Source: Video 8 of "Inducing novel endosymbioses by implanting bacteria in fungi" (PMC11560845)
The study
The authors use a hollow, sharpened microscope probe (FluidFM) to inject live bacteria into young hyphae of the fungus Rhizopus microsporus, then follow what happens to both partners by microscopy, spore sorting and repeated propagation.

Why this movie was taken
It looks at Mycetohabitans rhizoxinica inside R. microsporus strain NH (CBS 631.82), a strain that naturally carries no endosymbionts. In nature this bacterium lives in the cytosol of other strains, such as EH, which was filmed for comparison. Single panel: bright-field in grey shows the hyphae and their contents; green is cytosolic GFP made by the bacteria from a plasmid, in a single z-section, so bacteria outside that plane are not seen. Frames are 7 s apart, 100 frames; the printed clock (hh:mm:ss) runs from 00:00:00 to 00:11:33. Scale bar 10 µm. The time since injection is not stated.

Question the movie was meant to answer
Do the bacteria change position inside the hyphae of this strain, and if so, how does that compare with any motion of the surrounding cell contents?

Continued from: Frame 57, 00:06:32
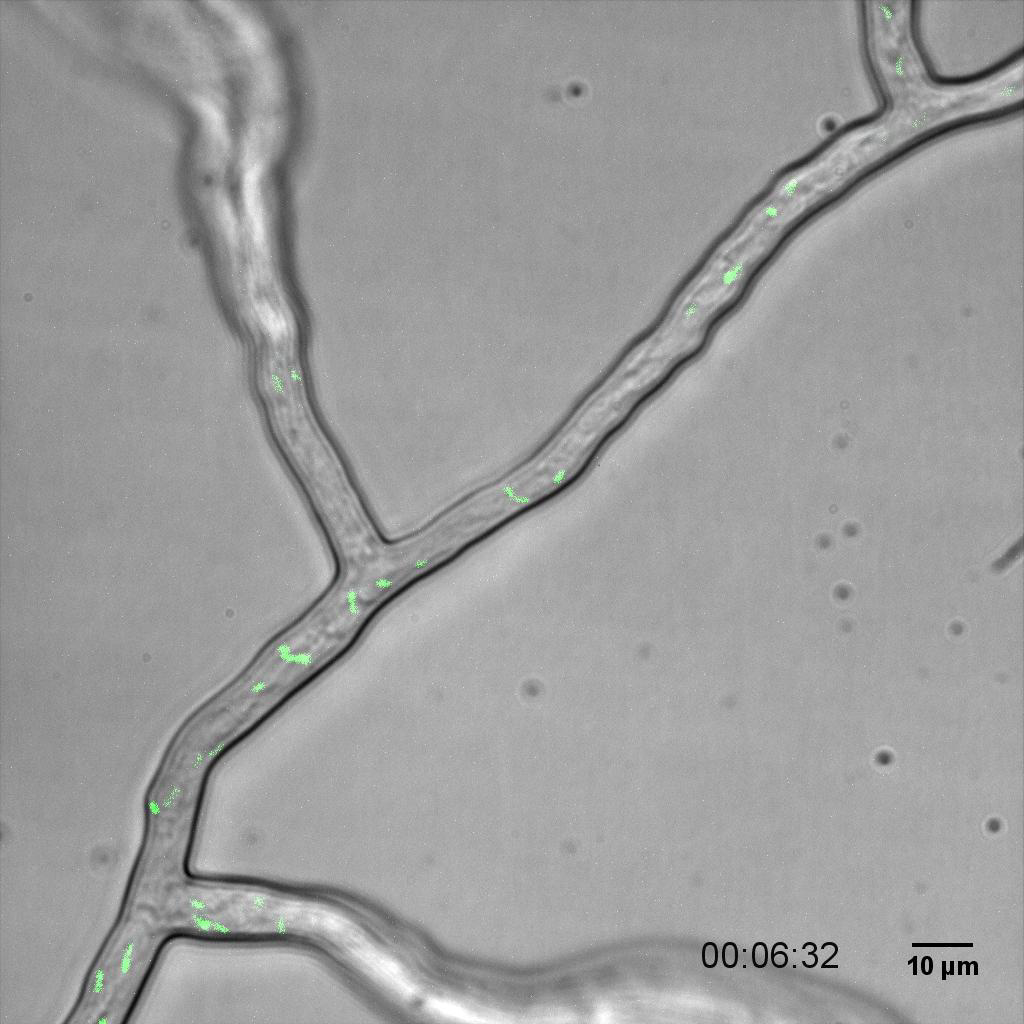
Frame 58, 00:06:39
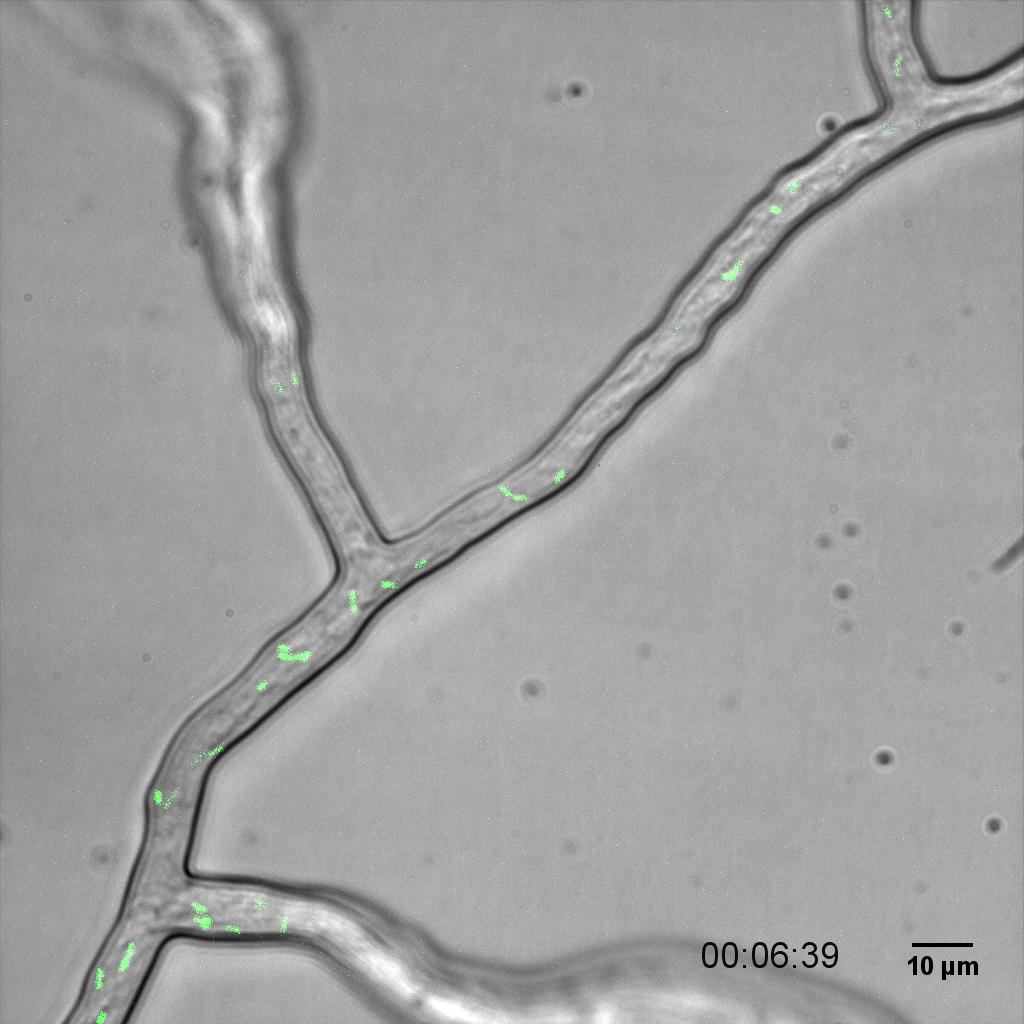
Bacteria only micrometres apart still move differently, while most of the population barely shifts in these 7 s. In the lower side branch, what looked like one elongated object resolves into two: one cell stays put and the other slips about 2–3 µm deeper along the wall (roughly 0.3–0.4 µm/s). Nearby cells hardly move, so a very local pull or flow, or bacterial motility, fits better than a surge through the whole branch. Their parting need not mean division.

The rod that apparently jumped back toward the lower junction now returns about 2 µm forward, while its faint neighbour shifts slightly the other way. This strengthens the case for reversible local transport over a reversal of bulk flow.

Beyond the upper branch, the two leading cells advance just under 1 µm, compatible with the slow drift, but the larger one behind them stays. The bent midway pair and the rod lying across the branch also hold, probably hindered by surrounding cytoplasm.

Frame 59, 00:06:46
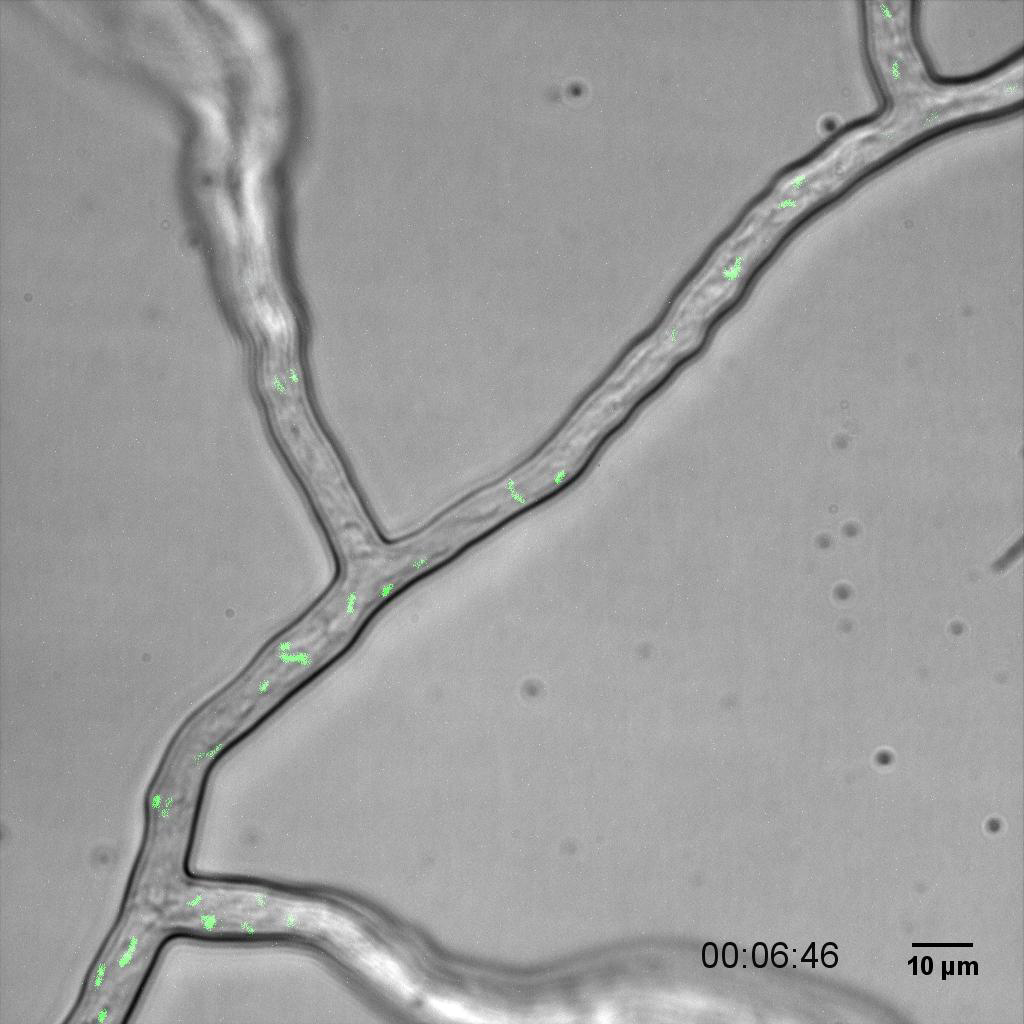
Short-range, cell-by-cell transport continues. In the lower side branch, the cell sliding along the wall goes about 2 µm deeper (again near 0.3 µm/s), so its pull or local flow has lasted at least two steps. Its neighbours do not share this: of two touching cells near the branch mouth, one shifts just under 1 µm inward while the other backs off about 1 µm, and they separate.

Beyond the upper branch, the follower of the leading pair advances about 2 µm, the leader about 1 µm and the larger cell behind them only about 0.5 µm. Granules in that stretch creep roughly 0.3 µm per step, so the larger cell is moving about as the cytoplasm does and it is the leading pair that outruns it. The rod across the hypha there turns more nearly perpendicular to the tube with little net travel, while the wall cell beside it holds. Local shear, or a pull on one end, could turn it; bacterial motility remains possible. The bent midway pair barely moves, as expected where the granules are nearly still.

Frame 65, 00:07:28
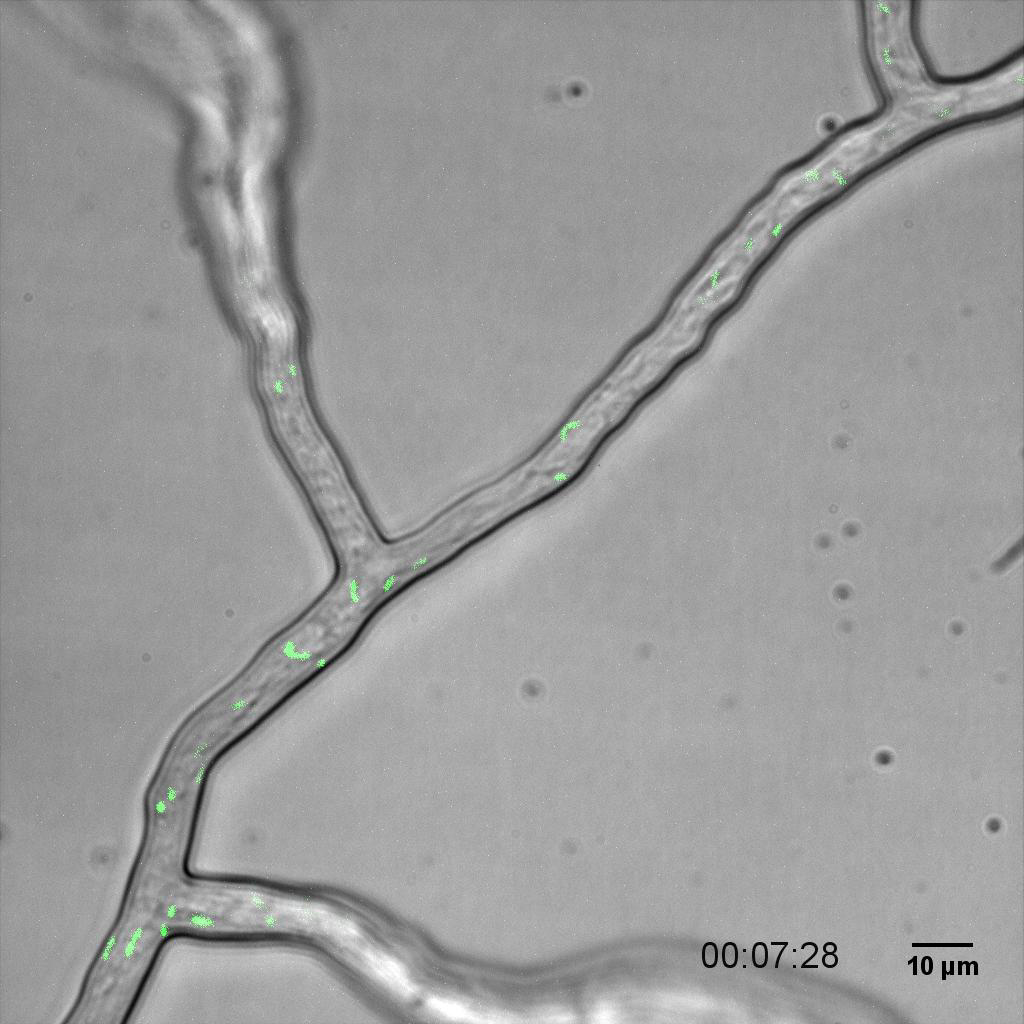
Wall-side holding and faster local transport now coexist within one width of hypha. Beyond the upper branch, the rod that lay crosswise swings round and advances about 14 µm in 42 s. It barely moves at first, covers about 6 µm in one 7 s step (0.9 µm/s), slows, and then starts again with a step of over 3 µm. It passes the wall cell, which does not move. Granules in this stretch creep at only about 0.04 µm/s, and faster flow away from the wall would not come in bursts, so an intermittent pull is likelier, with bacterial motility still possible. Farther on, the leading pair advances several micrometres more steadily, consistent with the drift.

Movement is still two-way below that branch. The small cell trailing the bent pair slips back about 5 µm, while another ends up against the wall beside the pair and stays. A faint rod at the bend retreats along the inner wall, then partly returns. The bent pair stays in place, with the granules near it almost as slow. At the lower side branch, one cell backs out about 4 µm into the junction and stops, so entry into a branch is reversible. Meanwhile a rod apparently runs up from the lower hypha into the same junction, about 14 µm in 21 s.

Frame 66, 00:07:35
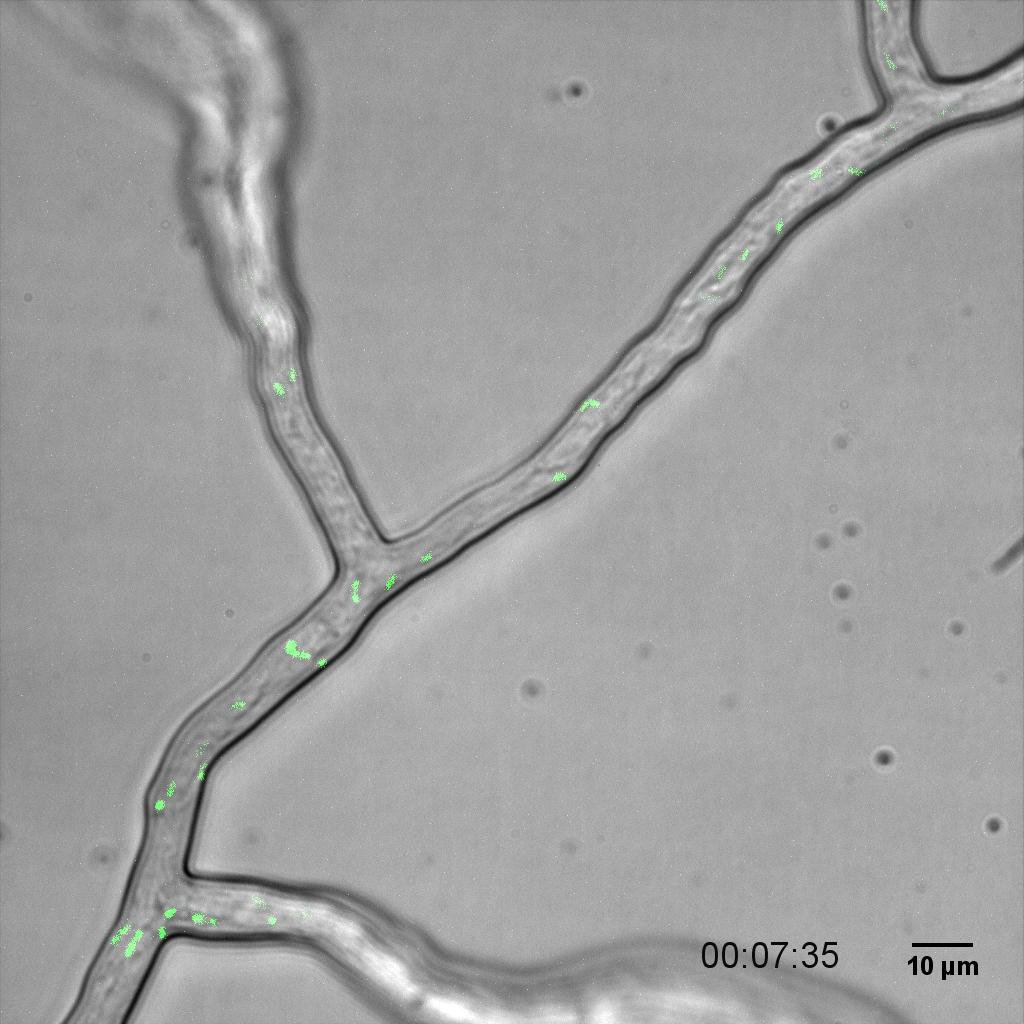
The rod beyond the upper branch makes another burst, about 5 µm in 7 s (roughly 0.75 µm/s). It had slowed before, and the wall cell it passed still does not move. This renewed run is nearly ten times the earlier drift estimate, so drift alone is unlikely. A narrow fast stream or intermittent motor-driven pulling fits better, with bacterial motility still possible.

Farther along, the front cell of the leading pair advances about 3 µm and its companion less than 1 µm. Behind them, one small cell slips back nearly 2 µm while the next moves forward just over 1 µm, so opposite motions persist within a few micrometres.

Just below the lower junction, a wall-side rod moves 2–3 µm toward the junction and tilts across the hypha beside a larger rod that stays put, suggesting a local pull or shear. The bent midway pair, its wall neighbour and the cells at the bend barely shift, and are probably still held by surrounding cytoplasm.

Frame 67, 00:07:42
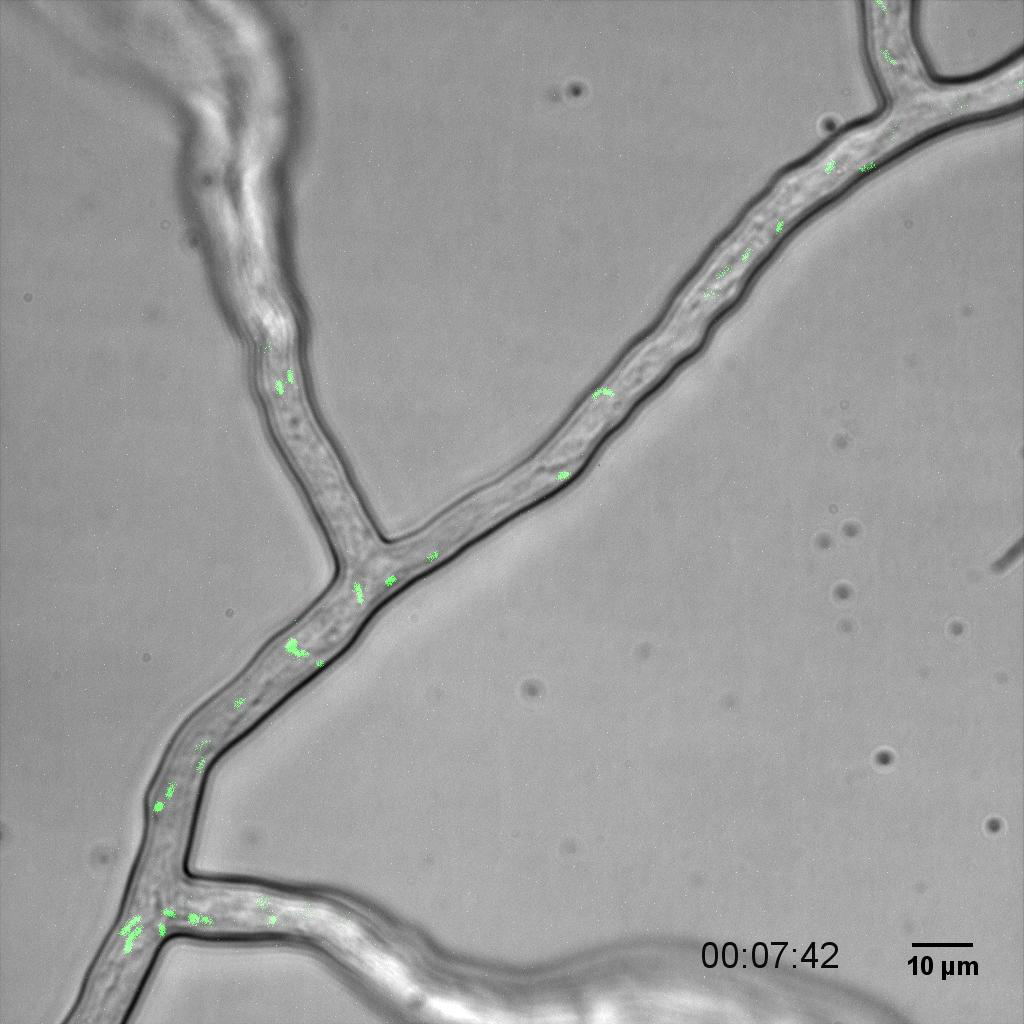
Bacteria along one stretch of tube are being moved selectively on top of a shared creep. Beyond the upper branch, the rod that has been running in bursts advances another 3 µm (about 0.4 µm/s), so this run is slowing but not over. Far ahead of it, the leading pair moves 2–3 µm the same way, and the companion that lagged last time now covers slightly more than the front cell. The four cells between them stay within about 0.5 µm. Granules beside them creep at about 0.06–0.1 µm/s, which is 0.4–0.7 µm in one step, so these four need no special holding: they are moving roughly as drifting cytoplasm would carry them. It is the fast cells that need another cause, such as pulling by motors, a narrow stream or their own propulsion.

Just below the lower junction, the wall-side rod slips a further 2 µm and now lies alongside the larger rod, which hardly moves. This renews the local transport there and shows contact at most, not adhesion. The bent midway pair stays in place.

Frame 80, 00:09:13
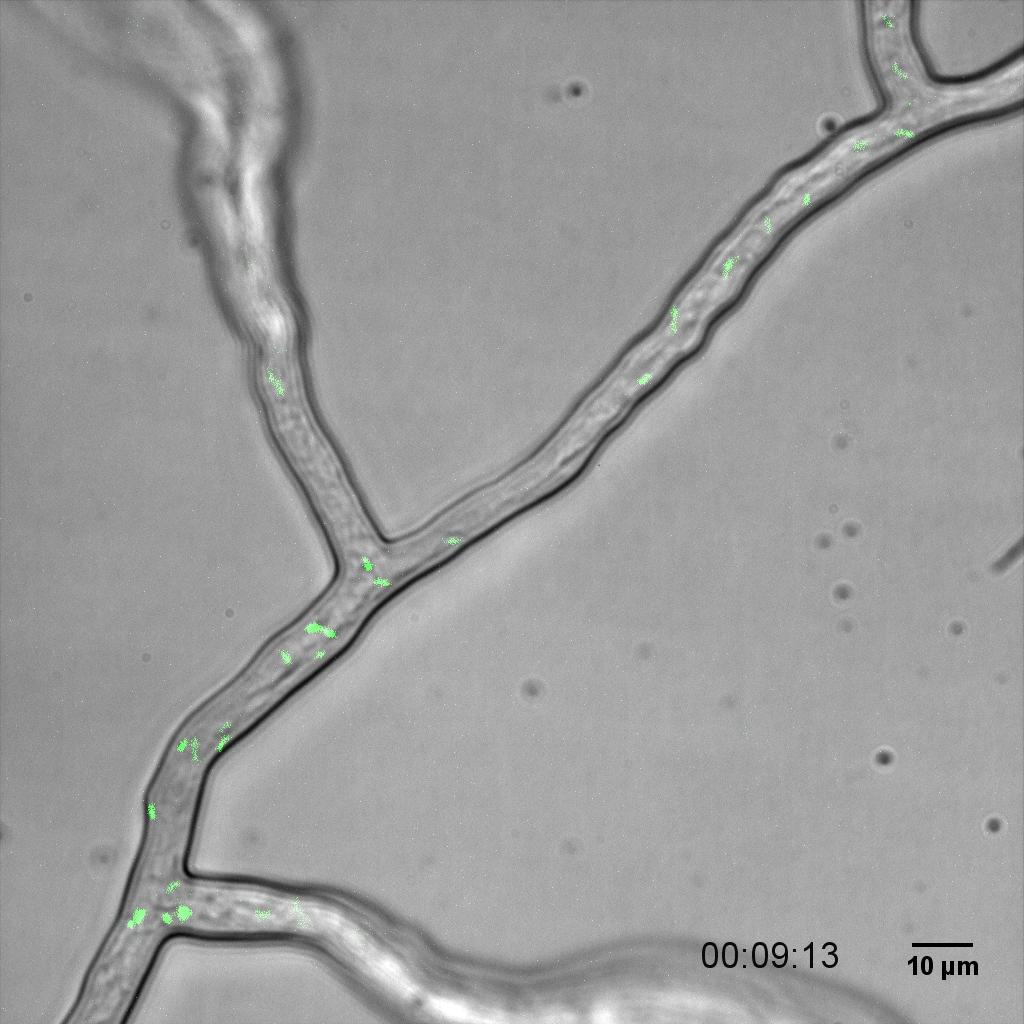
Holding inside this cytoplasm proves reversible: beyond the upper branch, the long-stationary wall cell comes free. It creeps about 2 µm in the first 42 s, then covers about 18 µm by the end (near 0.4 µm/s), gaining on the rod ahead, which also speeds up. During the first 21 s of this run, a rod leaves the pair below the lower junction, is seen partway, and stops some 17 µm up the wall (about 0.8 µm/s). The bent midway pair barely moves then, so a surge through the whole tube is unlikely. Runs also go both ways around that pair: one small cell apparently rushes up behind it, about 15 µm in 14 s, and another slips back roughly 10 µm from the upper branch. Motor-driven pulls fit this best; bacterial motility remains possible.

Slow carriage persists beneath the runs. The rear cell of the leading pair and at least two behind it advance about 6 µm in 91 s (near 0.07 µm/s), the same speed as the granules around them, whereas the front cell covers about 9 µm in the first 42 s and then stays near the far branch. The bent midway pair creeps about 5 µm forward (0.06 µm/s), only slightly faster than the granules beside it (0.04 µm/s), so it is drifting with them rather than firmly tethered.

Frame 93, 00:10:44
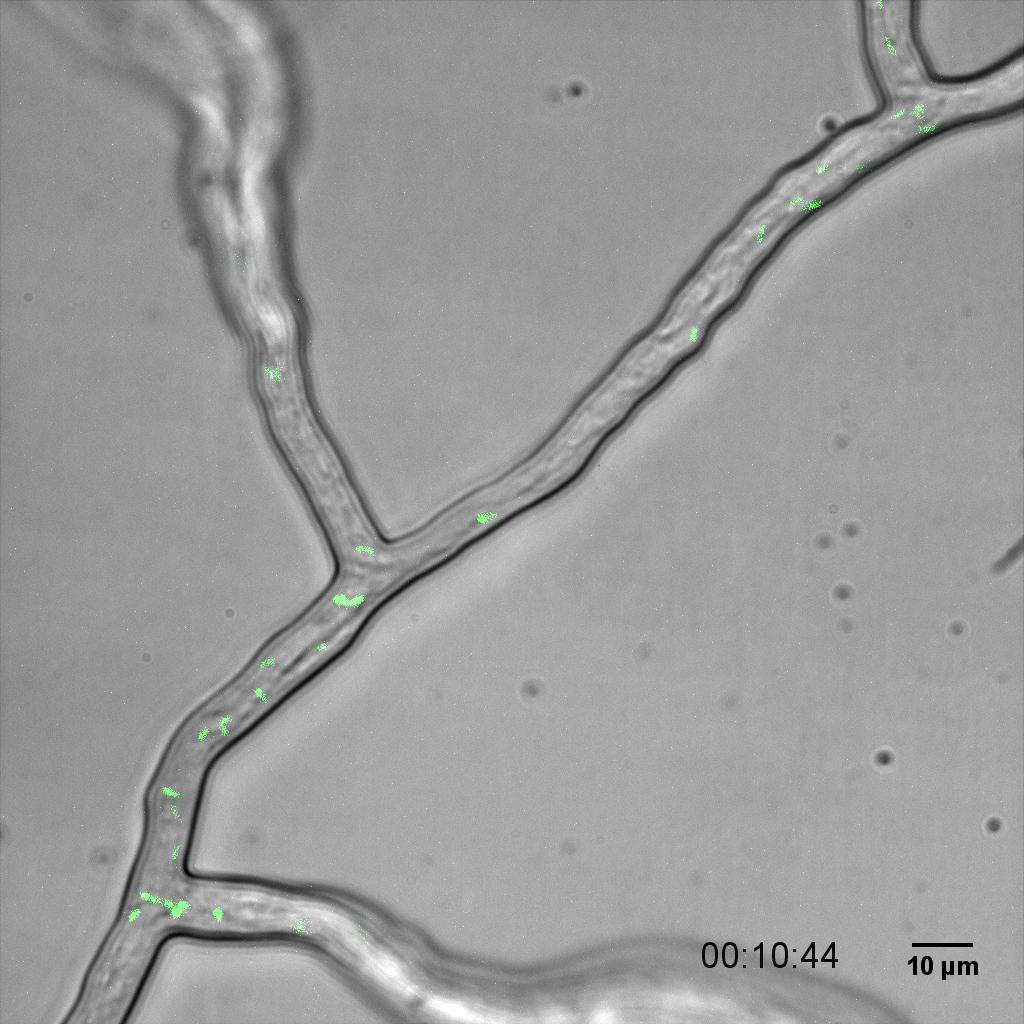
The longest run of the movie so far now plays out over a slow drift that carries nearly everything else. Beyond the upper branch, the rod ahead of the freed wall cell speeds along the upper wall for about 32 µm in 49 s (near 0.7 µm/s), overtakes several bacteria that hardly move, then stops among the distant group. Granules in that stretch move at only 0.06–0.07 µm/s, so a motor-driven pull is the likeliest cause, with bacterial motility possible. A small cell leaves the upper branch and runs about 14 µm in 21 s until it reaches another, and the two then show as one compact object. The freed wall cell goes about 6 µm in 14 s, then slows sharply.

The bent midway pair advances about 7 µm in 91 s (0.08 µm/s), matching the earlier drift estimate, so lasting tethering is ruled out. The rod on the wall above the lower junction creeps about 4 µm, as its granules do (0.05 µm/s). Just behind the midway pair, however, one small cell slips back about 3 µm, so the carriage is uneven.

In the lower side branch, a cell apparently backs out about 10 µm toward the junction, most of it in one 7 s step, then returns 3–4 µm inward while its deeper neighbour stays. At the far branch, cells already inside advance 3–5 µm, so drift probably carries symbionts into side branches.

